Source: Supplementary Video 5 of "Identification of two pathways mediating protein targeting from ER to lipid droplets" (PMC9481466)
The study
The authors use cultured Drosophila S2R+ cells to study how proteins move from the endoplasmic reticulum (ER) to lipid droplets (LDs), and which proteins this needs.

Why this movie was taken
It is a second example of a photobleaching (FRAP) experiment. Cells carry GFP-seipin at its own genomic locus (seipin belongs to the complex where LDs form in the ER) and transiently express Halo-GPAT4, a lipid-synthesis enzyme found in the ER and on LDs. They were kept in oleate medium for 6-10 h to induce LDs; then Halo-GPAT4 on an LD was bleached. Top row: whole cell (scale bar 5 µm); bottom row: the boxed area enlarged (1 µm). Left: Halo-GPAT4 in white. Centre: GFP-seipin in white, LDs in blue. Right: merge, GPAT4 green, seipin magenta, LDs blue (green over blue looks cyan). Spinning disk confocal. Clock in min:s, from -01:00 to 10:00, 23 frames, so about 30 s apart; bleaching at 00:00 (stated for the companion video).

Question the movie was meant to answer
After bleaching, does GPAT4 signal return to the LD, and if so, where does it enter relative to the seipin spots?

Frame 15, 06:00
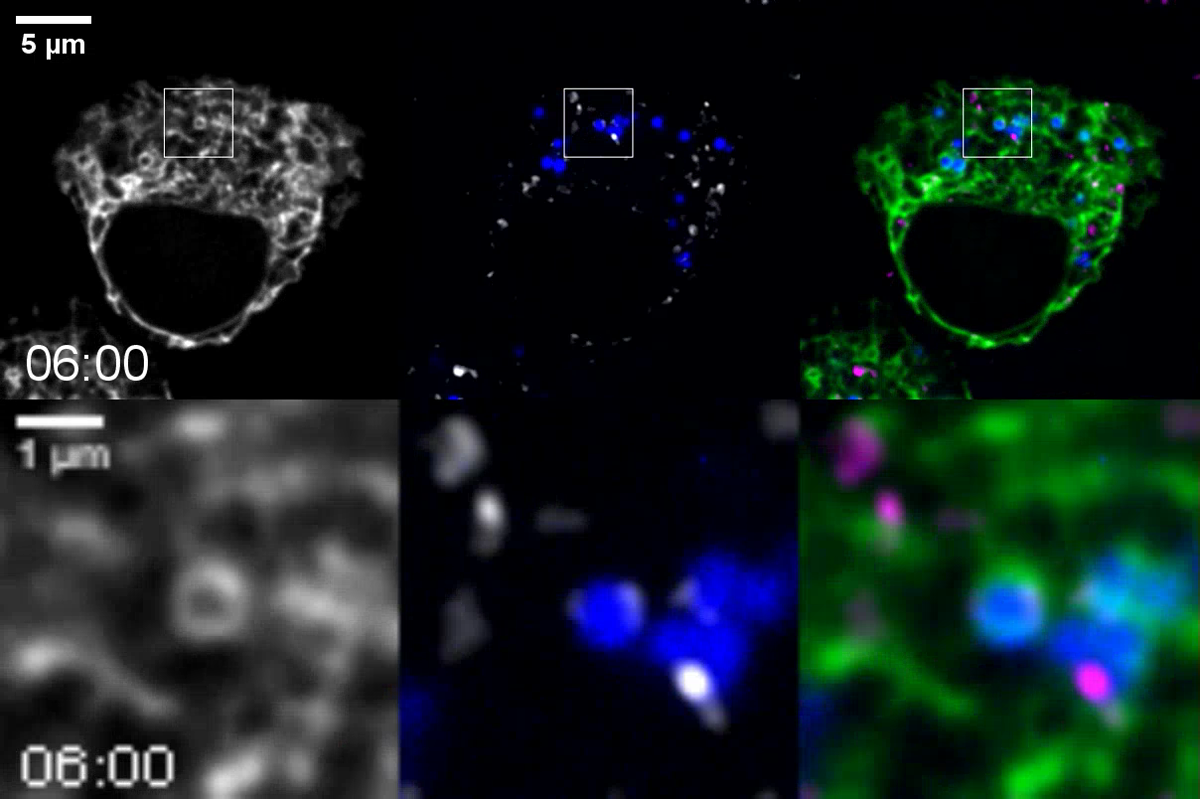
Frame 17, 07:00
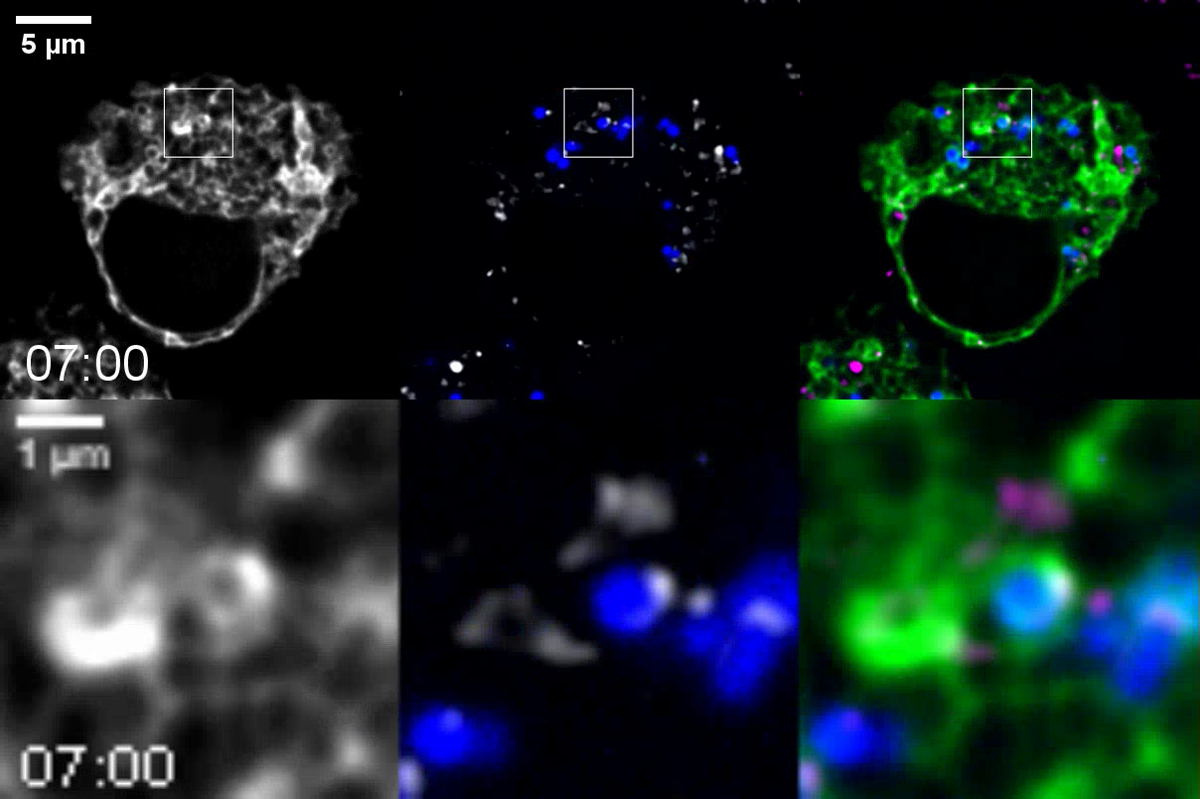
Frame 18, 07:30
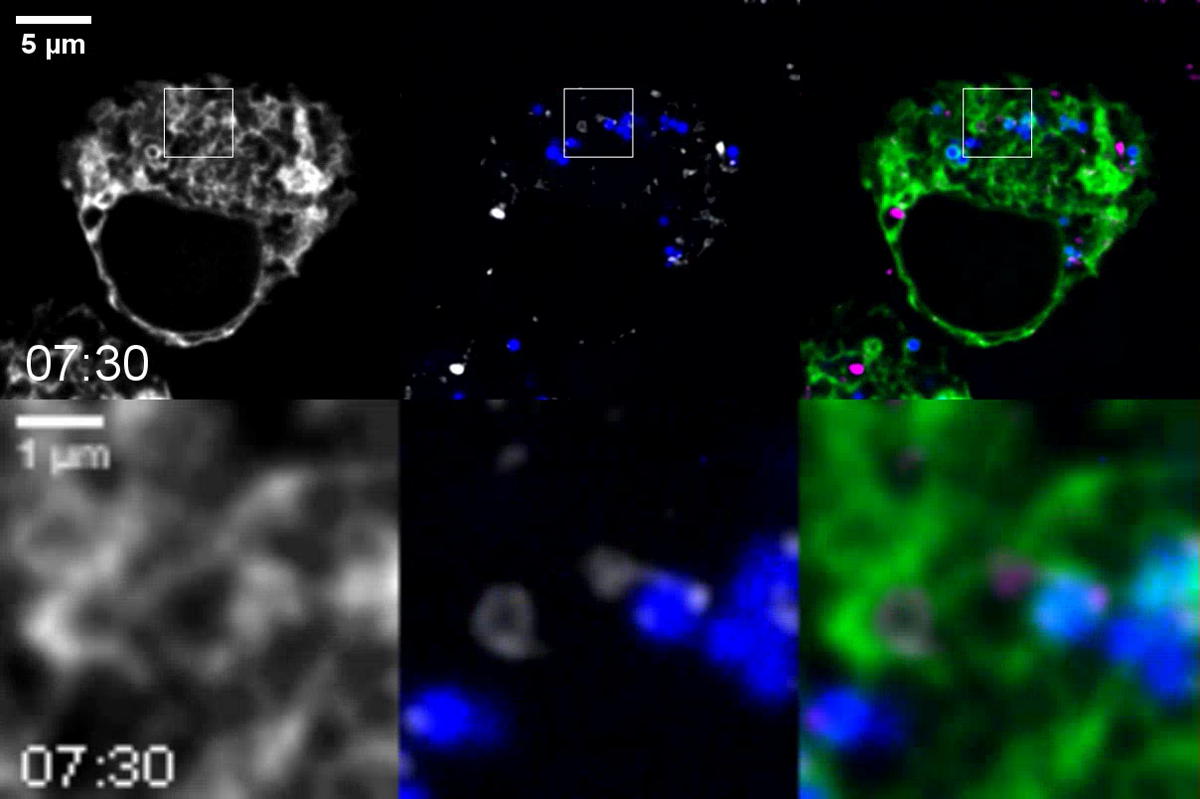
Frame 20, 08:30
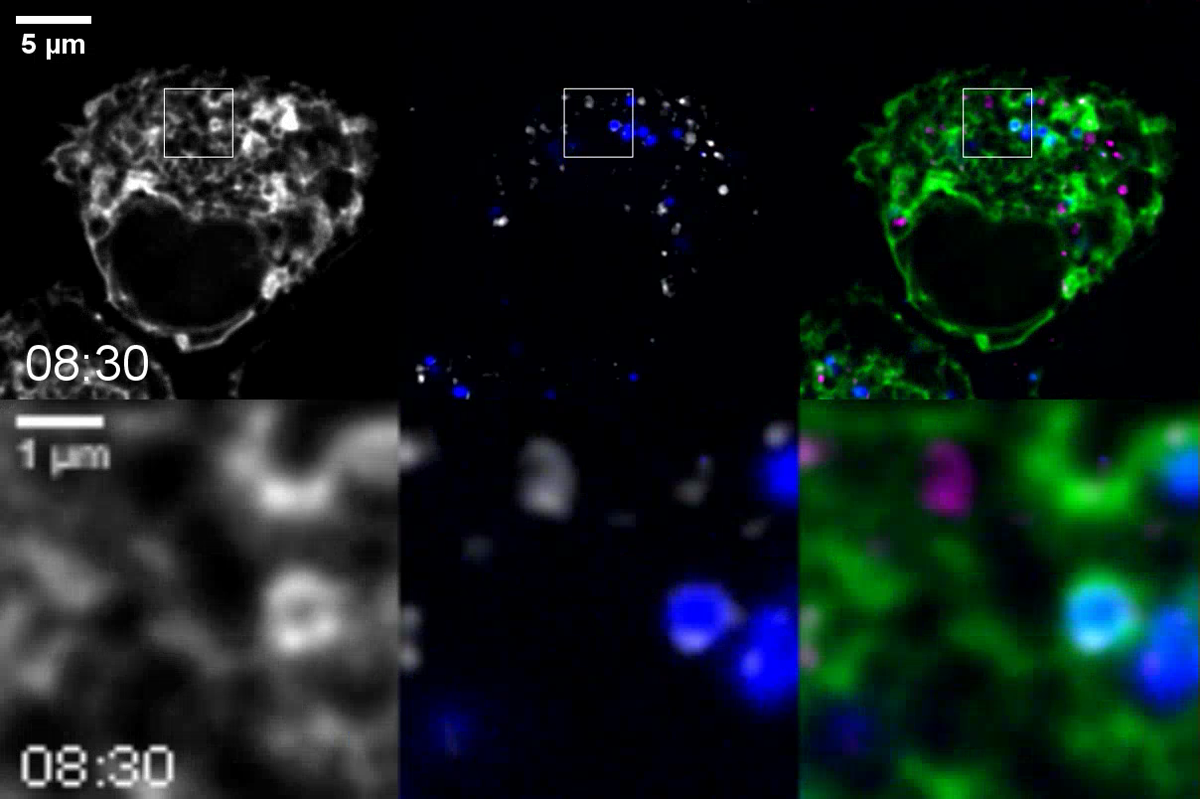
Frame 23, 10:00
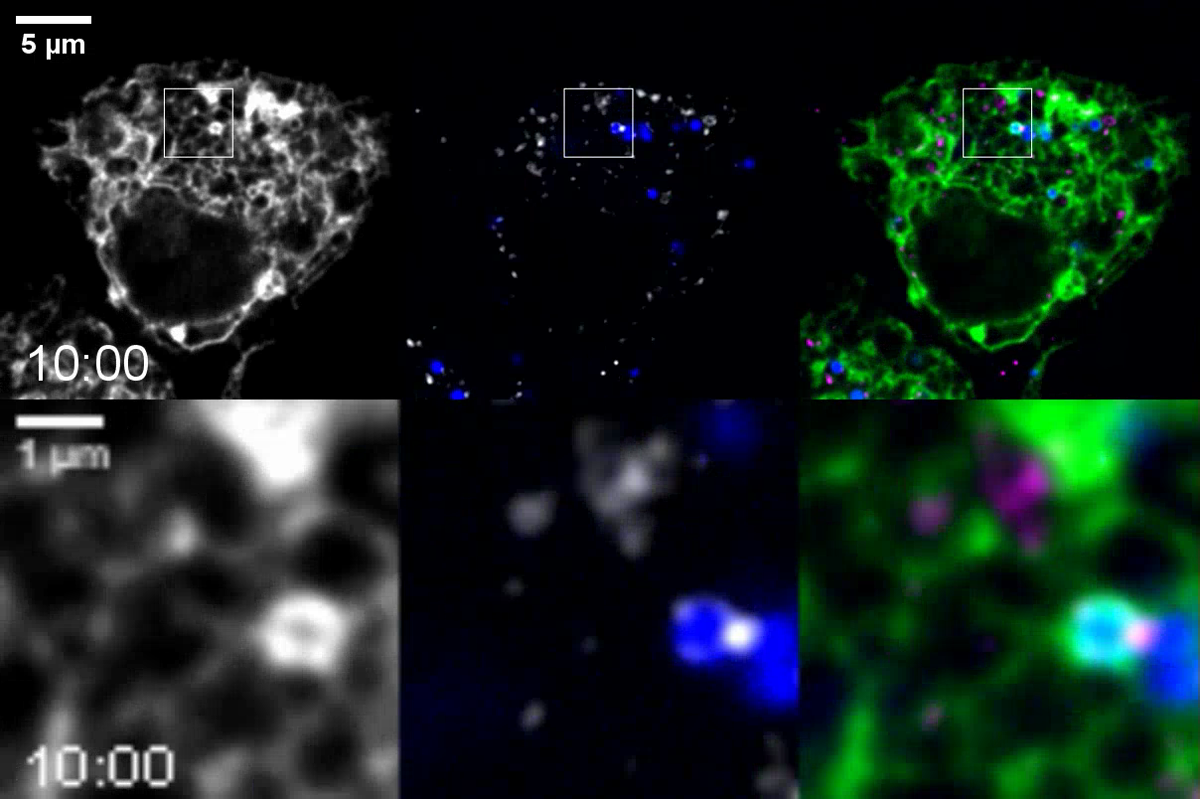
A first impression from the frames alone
The droplet that was selectively GPAT4-loaded before bleaching reloads above its touching neighbour, as if loading competence persists. Seen: before bleaching (-01:00, -00:30) this droplet carried far more GPAT4 than its cluster. After a dark interval it regains a rim (06:00) that becomes one of the brightest structures in the enlarged area (08:30-10:00), while the droplet touching it stays GPAT4-poor although seipin foci lie between them. Background: unbleached neighbours near steady state need not gain signal, so the point is that the earlier inequality re-emerges, not that the neighbours failed to recover. Inference: loading may depend on a lasting droplet property, such as its own ER bridge, fusion machinery or surface composition, rather than on local ER supply or seipin proximity. Caveats: the droplet moves between frames, so its identity is likely but not certain; focus varies; and other droplets at the cluster's far end also carried GPAT4.

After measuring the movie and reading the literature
Bleached droplet refills more than its neighbours
In one cell, a lipid droplet rich in a fat-making enzyme refilled above the nearest other droplet after bleaching, but in the only comparable movie a bleached droplet did not regain its lead, so lasting droplet "memory" is not shown.

What could not be shown comes first. A lasting loading property of a droplet needs repeat bleaching of rich and poor droplets, 3D tracking and images of ER bridges; none can be done on these files. The one repeat available, the companion FRAP movie, goes against it: its bleached droplet was brighter than its neighbour before bleaching (at least 251 vs 162-207) but dimmer at 10:00 (116 vs 188). The neighbour there was less bleached, so this is weak evidence, but the count is a regained lead in 1 of 2 movies, one droplet each.

In the main movie the core of the observation holds. GPAT4 on the bleached droplet, relative to the cell's ER, fell from at least 2.4-2.8 (clipped) to 0.09 and climbed to 2.0-2.55 at 08:30-10:00. The nearest other droplet fell from 1.51 to 0.34 and ended at 0.6-0.8. From 06:00 on the target was above the nearest droplet in 9 of 9 frames, and above every droplet detected in the inset in 7 of 9. The first reader was wrong that the neighbours were unbleached. Contact was not constant either, and the nearest droplet is not one tracked object: it reads 1.31 at 08:00.

Several limits remain. Two tracking steps leave 0.43 and 0.45 µm unexplained, about half the droplet spacing. Other droplets dip about two-fold at 04:00-05:30, so focus or detection matters for rank. A spot outside the inset was brighter at 08:30. The neighbours' early signal may be blur from the saturated target.

The likely reading is ordinary: droplets differ in their access to GPAT4, and this one was open. GPAT4 moving to only some droplets, through ER connections and over minutes, is known from the same cell type (tau 3.6 min; expanding droplets), and the cell-fusion movies show it by eye. The companion droplet recovers with a time constant of 2.9 min. Supply from nearby ER is a rival; target level did not follow the surrounding ER signal (correlation -0.09), though one adjacent patch could be missed.

The source paper shows recovery (Fig. 6a), selective rescue (Fig. 5) and ER-only FRAP (Extended Data Fig. 4), but in what I read ranks no neighbouring droplets. What is left as new is one droplet in one cell that refilled above those around it. That is seen; its cause and its persistence are untested.

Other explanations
1. Local ER supply: bright ER lies beside the target at 03:30-05:30 and 07:00. Against: target level does not follow the surrounding ER signal (correlation -0.09, change against prior surround -0.09), and it rises while the surround falls. This 1-2 µm median would miss a single adjacent patch. About 15%.
2. Droplet swap: the late ring is another, already loaded LD. For: residual steps of 0.43 and 0.45 µm. Against: gradual climb, constant left-hand place. About 10%.
3. Neighbours had little surface GPAT4 to begin with and their 1.5 is blur from the saturated target. Then they had nothing to regain and the contrast only restates unequal loading. Cannot be excluded; compatible with the best explanation.
4. Focus and display: two-fold dips in other LDs show this is real. It cannot make the 20-fold rise, but could affect rank. About 15% as main cause of the rank.
Seipin foci lie between rich and poor LDs, so nearness to seipin alone does not select; not tested further.

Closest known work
Nearest, opened: PMC3913038. Drosophila S2 cells; GPAT4 reaches only some pre-existing LDs through several ER junctions after a lag of 1-25 min, then tau 3.6 ± 1 min; states that TG enzymes sit on a subset of LDs. Same: selective loading, minutes time scale. Left as new: a single bleached LD refilling above nearby LDs.
PMC5035145 (passages opened): a subset of LDs becomes expanding LDs when GPAT4 arrives over bridges. Differs: no post-bleach rank test in the passages read.
PMC9481466 (source, opened): recovery and selective rescue, no rank among neighbours.
PMC13278972 (passages opened): human cells, LD cargo crosses seipin-containing bridges in both directions and is confined in LD nanodomains; no such rank test in the passages read.
PMC5748981 (search entry only, not opened): yeast LD subpopulation with its own proteome.
Wilfling 2013, cited by these as the origin of the model: tried as PMC3727400, not in the open collection, so whether it already has this contrast is unchecked.

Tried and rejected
Measurements against the reading: Video 4 lead not regained; target not top of the inset in 2 of 9 frames (3 of 9 with the small disc); nearest LD 1.31 at 08:00, and 0.67 and 0.76 at 00:30-01:00, when the target was below it; a brighter spot outside the inset at 08:30; two identity steps of 0.43-0.45 µm; brightest other LD fell two-fold at 04:00-05:30.
Rejected: whole-cell dimming or gain as the cause of recovery (bleach is local; ER median moves only 75 to 89); repeated frames (each differs by 9.9-19.9 grey levels); unbleached neighbours.
Withdrawn: my first neighbour slope used hand-picked frames; the rule-based one gives 0.045 per min. Also withdrawn: that far-end LDs stayed loaded without a break, and that Video 4 could not test the lead.
Left open: GPAT4-seipin sector correlation, often 0.6-0.9 but negative or near zero in other frames; bleed-through and shared ER not controlled. A check failed on a missing module.

